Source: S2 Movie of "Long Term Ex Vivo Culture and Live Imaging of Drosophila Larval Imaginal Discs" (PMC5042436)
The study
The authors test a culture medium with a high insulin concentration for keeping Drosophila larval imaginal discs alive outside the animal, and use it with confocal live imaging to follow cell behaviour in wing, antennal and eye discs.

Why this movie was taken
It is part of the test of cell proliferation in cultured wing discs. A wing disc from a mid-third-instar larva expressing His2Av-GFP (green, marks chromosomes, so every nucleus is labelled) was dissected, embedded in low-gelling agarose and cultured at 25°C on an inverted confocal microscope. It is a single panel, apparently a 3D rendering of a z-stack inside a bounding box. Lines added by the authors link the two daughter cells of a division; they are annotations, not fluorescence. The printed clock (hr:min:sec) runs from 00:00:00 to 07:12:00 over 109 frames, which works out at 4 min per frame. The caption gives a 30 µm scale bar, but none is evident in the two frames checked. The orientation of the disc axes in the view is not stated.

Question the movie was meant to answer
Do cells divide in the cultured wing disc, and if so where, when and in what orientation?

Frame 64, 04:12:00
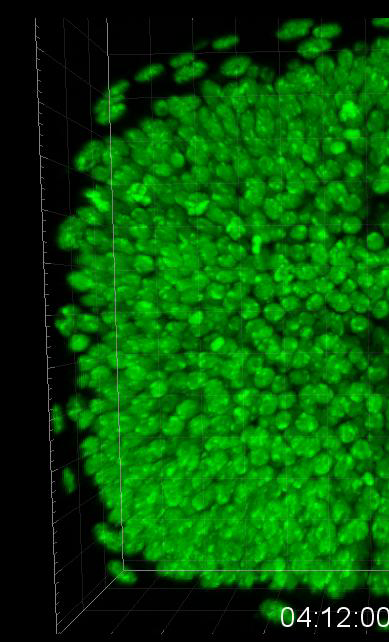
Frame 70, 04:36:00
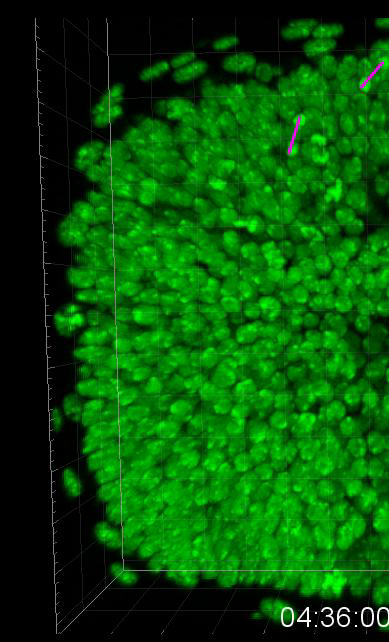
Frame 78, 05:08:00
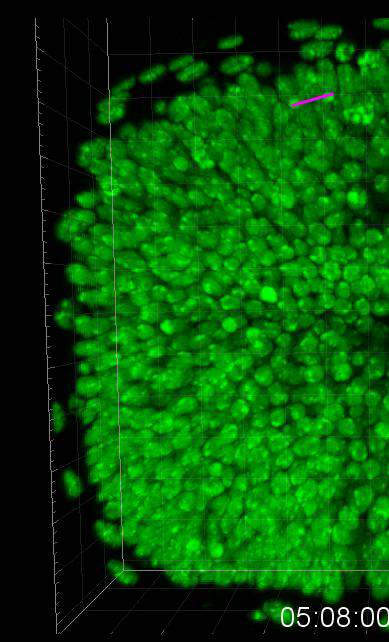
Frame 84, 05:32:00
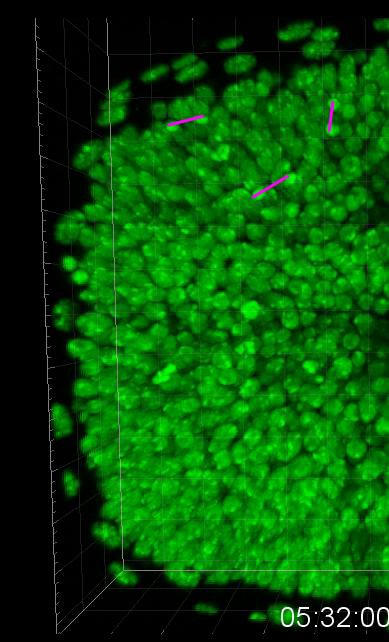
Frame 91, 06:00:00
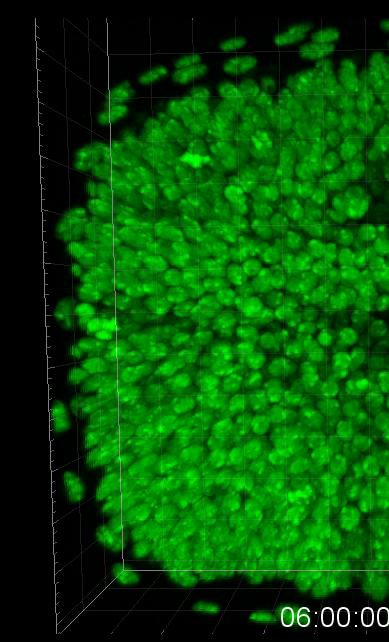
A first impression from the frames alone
A cell forms a plate, appears to split, then returns as one bright nucleus that relaxes slowly: possible failed chromosome separation. Seen: a large granular nucleus (276 min) narrowed to a bar (288), showed two adjacent bodies (296), then became one smooth, very bright sphere (308). The sphere stayed bright to about 332 min, then broadened, dimmed and regained nuclear texture by 340-360. Other daughters often faded within about 8 min. Dimming with restored texture argues against pyknosis, which should stay compact or fragment. Inference: failed anaphase or furrow regression giving a tetraploid nucleus, mitotic slippage, or two daughters stacked along the line of sight with slow mitotic exit. In other work, imaginal cells that fail to segregate chromosomes often leave the epithelium, so its later fate matters.

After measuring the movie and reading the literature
One dividing cell may rejoin its two nuclei
In one cell of a cultured fly wing disc, a chromosome plate was followed, after one frame in which nothing could be seen, by two touching and unusually bright nuclei that stayed bright far longer than in any marked division and faded into what looks like one large nucleus; whether division failed, two daughters overlap, or a cell died cannot be told from this movie.

The claim needs a count of nuclei in depth, a membrane marker and a DNA measurement. None can be had from a rendered movie, so failed chromosome separation is untested. What follows concerns 1 cell in 1 disc.

A wing disc cell normally rounds up apically, lines up its chromosomes and pulls them apart within minutes. In annotated divisions the daughters are a median 26 px apart one frame after anaphase and dim within two or three frames.

The cell in question condenses to a bar at frame 73. In frame 74 its place is dark, which the first reader missed. In frame 75 two smooth, unequal, bright bodies sit 12.5 px apart, on an axis at 89 degrees to the bar, as sister nuclei would. They merge in view, become two-lobed again at frames 79 and 81-83, and fade by about frame 92. The three brightest maxima of the movie are theirs. Their persistence is matched by 0 of 90 annotated divisions. From frame 99 on, one large textured nucleus lies there. Its median signal is 2.2 times the local median, the highest of 58 nuclei, and it ranks first in 13 of 15 analysis settings and second in 2.

Several results go the other way. The dark frame is not itself abnormal: 8 of 96 annotated divisions are as dark in their anaphase frame, so a normal division partly hidden in depth remains possible. The twofold value is unstable: it drops to about 1 in frames 93-94, varies from frame to frame, and is approached by another nucleus at 2.1. The mother reads about 1 before frame 67. The body jumps 12 px at frames 79-80. Ordinary daughters are also sometimes scored close together (minimum 3.2 px).

I therefore favour aberrant mitotic exit with sister nuclei that stay together (about 40%), over overlapping normal daughters (31%) and a dying cell (23%). The outlying brightness and persistence are seen; cause, ploidy and survival are inferred.

The source paper counts divisions by the hour, shows one normal division in depth and plots orientations, and counts caspase-positive cells. This cell carries no division line, and no failed division was found in the passages and figures read. The nearest opened paper reports slower mitosis after 4-6 h of culture. What is left as new is a single unreplicated time course. Reslicing the original stack at frames 73-99 would settle it.

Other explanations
(a) Normal division tilted toward the viewer, or sisters overlapping in projection, with slow relaxation: about 31%. For: the authors' XZ panel shows division at the apical surface and return in depth. The dark frame does not exclude a normal division: 8 of 96 annotated divisions are as dark within 24 px in their anaphase frame (the drawn lines hide some signal, so this may be too high). Two-lobed to frame 83. Against: overlap alone does not explain clipped brightness lasting beyond all 90 annotated divisions; no second nucleus clearly separates by frame 109. Annotated divisions may be a biased control, because divisions along the line of sight are the hardest to mark. 
(b) Dying cell, pyknotic nucleus in two pieces: about 23%. For: smooth, saturated, unequal spheres are its classic look; about 100-170 caspase-positive cells per disc in culture and in vivo. Against: area does not shrink to specks and a textured nucleus occupies the site to the end; a healthy nucleus moving over a fading corpse would mimic this and is not excluded. 
(c) Bar and spheres are unrelated cells: overlaps (a) and (b), about 6% for other combinations. The 89 degree geometry speaks against it, but only as one case. 
(d) Display artefact: unlikely; neighbours in the same frames do not change and no frame is repeated.

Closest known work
Nearest opened: PMC4159298: in cultured wing discs mitoses fall in number, and those after 4-6 h are slightly but significantly slower than in the first 2 h. Same: slowed mitosis at a similar hour of culture. Differs: mean duration seen with a junction marker; no persistent condensed sister nuclei in the passages read. 
PMC11379398 (opened): Ankle2, BAF or Lamin depletion in wing discs gives hypercondensed DNA resembling pyknosis, and apoptosis. Differs: RNAi; wing disc data fixed. 
PMC11398662 (opened): induced endocycling cells in wing discs resist apoptosis and are not eliminated from the epithelium; it cites Gerlach 2018 on cytokinesis failure, not opened. Differs: induced. 
PMC4958339 (abstract only): spindle angles vary widely before anaphase in wing discs, which favours rival (a). 
Left as new, if real: one time course of one unperturbed cell. No print case of a spontaneous failed division in a wild-type cultured disc turned up in nine searches, which match titles and abstracts only.

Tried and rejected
Automatic tracking from frame 75 jumped to a neighbour at about frame 80; those later rows were discarded and the comparison restarted at frame 99. Long tracks of ordinary daughters for a twofold test left only 2 daughters, both below 1x; too few, so nuclei present in frames 99-109 served instead. A nearby second mitosis (frames 74-75, about 245,328) was considered as a matched control but its daughters could not be followed safely. A search for hidden anaphase poles in frame 74 found no bright body (peak 170.6 within 24 px). The claim that the dark frame is itself abnormal was dropped, since 8 of 96 annotated divisions match it. The fivefold-longer-than-normal style of claim was avoided because the walker can switch nuclei. S3 Fucci movie cannot show chromosome separation. The blob listing of a check was cut short and replaced by a check.

